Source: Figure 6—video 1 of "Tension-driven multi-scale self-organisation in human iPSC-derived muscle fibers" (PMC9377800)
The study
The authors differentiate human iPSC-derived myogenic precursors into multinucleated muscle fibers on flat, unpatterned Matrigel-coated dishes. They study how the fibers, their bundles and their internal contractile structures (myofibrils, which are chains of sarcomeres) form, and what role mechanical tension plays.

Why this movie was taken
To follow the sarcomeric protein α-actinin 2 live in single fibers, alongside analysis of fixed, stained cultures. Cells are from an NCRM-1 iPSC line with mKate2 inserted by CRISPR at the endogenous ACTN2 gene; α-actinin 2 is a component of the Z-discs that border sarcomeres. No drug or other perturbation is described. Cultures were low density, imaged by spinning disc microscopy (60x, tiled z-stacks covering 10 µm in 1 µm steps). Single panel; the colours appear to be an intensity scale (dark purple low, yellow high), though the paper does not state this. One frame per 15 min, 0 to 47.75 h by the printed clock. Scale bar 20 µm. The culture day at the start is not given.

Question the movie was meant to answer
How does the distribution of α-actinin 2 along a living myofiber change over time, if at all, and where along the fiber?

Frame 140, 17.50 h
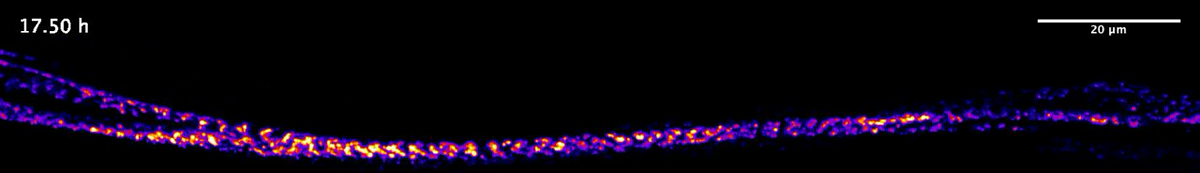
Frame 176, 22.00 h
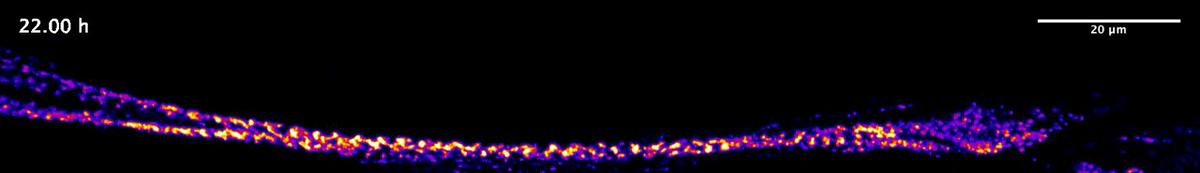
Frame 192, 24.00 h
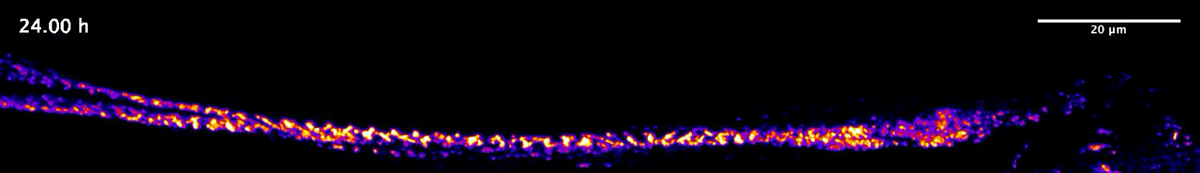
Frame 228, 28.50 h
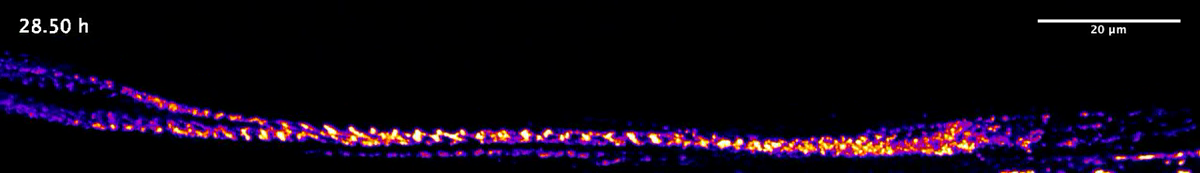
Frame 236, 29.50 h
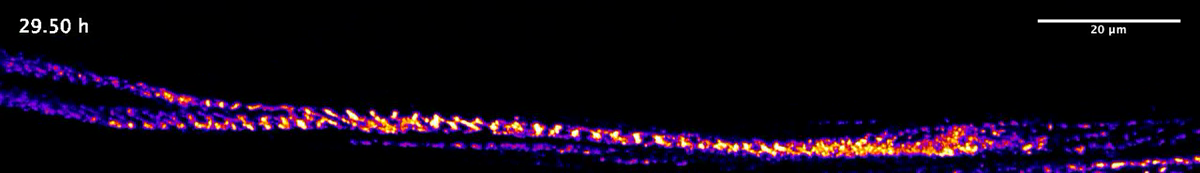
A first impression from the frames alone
Periodic α-actinin 2 file appears near 3 µm and tightens to about 2 µm as the fiber shortens. Seen: coarse bodies stand about 3.0-3.2 µm apart at 17-28.5 h. The spacing falls to about 2.7-2.8 µm at 30.5 h and 2.5 µm near 32 h, then contrast is lost. From about 39.5 h, narrower cable-wide bars stand about 2 µm apart. Tracked cable stretches shorten by roughly 20-40% over this period, enough to explain much or all of the change. Established: common premyofibril models start with short mini-sarcomeres that lengthen. Inference: here over-long units may be set out first and then contracted into register, with the number of units conserved. The contrast gap at 33-39 h means lineage is not shown, and new insertion or replacement remains possible.

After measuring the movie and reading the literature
Striation units move closer as muscle fiber shortens
In one cultured human muscle fiber, blobs of a Z-disc protein stand about 3 µm apart and later about 2 µm apart while the same stretch of fiber shortens by a third to a half; no stretch gained blobs, but a constant number could be shown in only one of the four overlapping stretches counted.

Two decisive tests are missing: following marked α-actinin from the 3 µm bodies into the 2 µm bars, and blocking contraction. A third, constant unit number, could be run and passed in only one of four overlapping segments of this single fiber.

The observation itself holds. α-Actinin 2 bodies stand about 3 µm apart from 17 to 29 h, well above a shuffled null, and about 2 µm apart after 40 h. Two corrections apply. The change is graded: distal cable reaches 2.0-2.1 µm by 30-34 h and stays readable, while mid-cable the pattern is near or below the null at about 32-39 h. The bars at 39.5 h are a sharpening. Shortening is also larger than stated, 36-53% from 26 to 44 h; re-tracking mostly agreed, except that one setting put the 500-660 stretch at 8.3 rather than 10.5 µm.

Do the same units come closer? In the distal segment, 5-7 bodies are counted in 72 of 73 frames, averaging 6.1 early and 6.2 late, while the count expected from shuffled texture falls from 9.7 to 7.3. Bars there run back unbroken from 45 to about 33 h; between 30 and 34 h one body is ambiguous. In the other three segments the count falls 17-37%, toward the null, so late counts there say little and loss or merging is possible. No segment gains bodies, and decoded fluorescence per segment does not rise while the cable thickens. This speaks against net insertion, not against balanced turnover. An earlier count in fiber-moving coordinates was dropped because its null was just as constant.

Spacing also follows local length across windows (Spearman 0.60, non-independent). A retracting end in the second α-actinin movie shows the same coupling, from about 2.1 to 1.6 µm, without any 3 µm stage.

The cause is untested. Proximal material slides inward about 27 µm and the authors say ends often detach, so a stretched fiber returning to its usual sarcomere length is enough. "Over-long units laid out first" is one reading only, and fixed transitional fibers averaging about 2 µm argue against it as a rule.

The source plots the change: Figure 6D insets peak near 3 µm at 24 h and near 2 µm at 48 h, but passages read discuss only amplitude. Related work opened describes spacing that grows or units that divide. Eight searches found no report of this direction with count followed. It is a modest, partly plotted case of known length-spacing coupling, seen during assembly.

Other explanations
1. Net insertion of new units. Predicts more bodies and probably more label; seen in 0 of 4 segments. Single insertions balanced by losses are not excluded. About 8%.
2. Replacement by a different 2 µm lattice, or another strand turning into view. Distally opposed by continuous bars at 33-45 h and intermediate spacings. Mid-cable it remains open, because the pattern is near or below the null at 32-39 h. About 10% distally, higher mid-cable.
3. Loss or merging of bodies. Fits the falling counts of 3 segments, but these follow the null and may only reflect blurring. Not resolved.
4. Foreshortening or scale change. Tilting 22 µm to 12 µm needs about 18 µm of rise in a 10 µm stack (inference). Under 3%.
5. Tracking by one period off. Slips occur at 19-25 h, so only 26 h onward is used; the spacing itself needs no long tracking.
6. Ordinary stretched fiber versus an over-long assembly stage. Not separable here; fixed transitional fibers average about 2 µm, which speaks against a general 3 µm stage.

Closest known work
Nearest: PMC9377800 (source, opened): same fiber, both periods in the 6D insets. Left as new: the graded timing along the cable, its coupling to local shortening, and the constant count in one segment.
PMC12239948 (opened in passages): fly flight muscle, over-long sarcomeres divide under passive tension; it notes that contraction shortens sarcomeres. Here long units come closer with no net gain.
PMC6307863 (opened in passages): human cardiomyocytes, α-actinin 2 spacing rises from about 0.5 to 1.7 µm; opposite direction.
PMC6005683 (opened in passages): fly flight muscle, sarcomeres about 1.8-2 µm at first, number rises, later 3.2 µm; strn-mlck mutants hyper-contract after normal numbers form.
PMC5399620 (opened in passages): tension before simultaneous assembly; no spacing decrease in the passages read.
PMC10624428 (search abstract only): Z-body and Z-line measurement.
Sarcomere length following fiber length is textbook physiology (established knowledge).

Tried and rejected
Counting ridges in fiber-moving coordinates gave a steady 6, but a shuffled null in the same coordinates also gave a near-constant 6.1-7.0, because the filter stretches with the fiber. That count is not used as evidence; it was replaced by the image-coordinate count. The mean-profile kymograph alone risks aliasing. One registration run timed out. Automatic registration at 14.5, 25.5 and 32.5 h failed; 25.5 and 32.5 h were set by eye, and the second carries 4-14% of the shortening. The re-tracking reused the hand-set 32.5 h step. Data before 26 h were not used for counts. A first Figure 6-video 2 analysis summed the wrong axis.

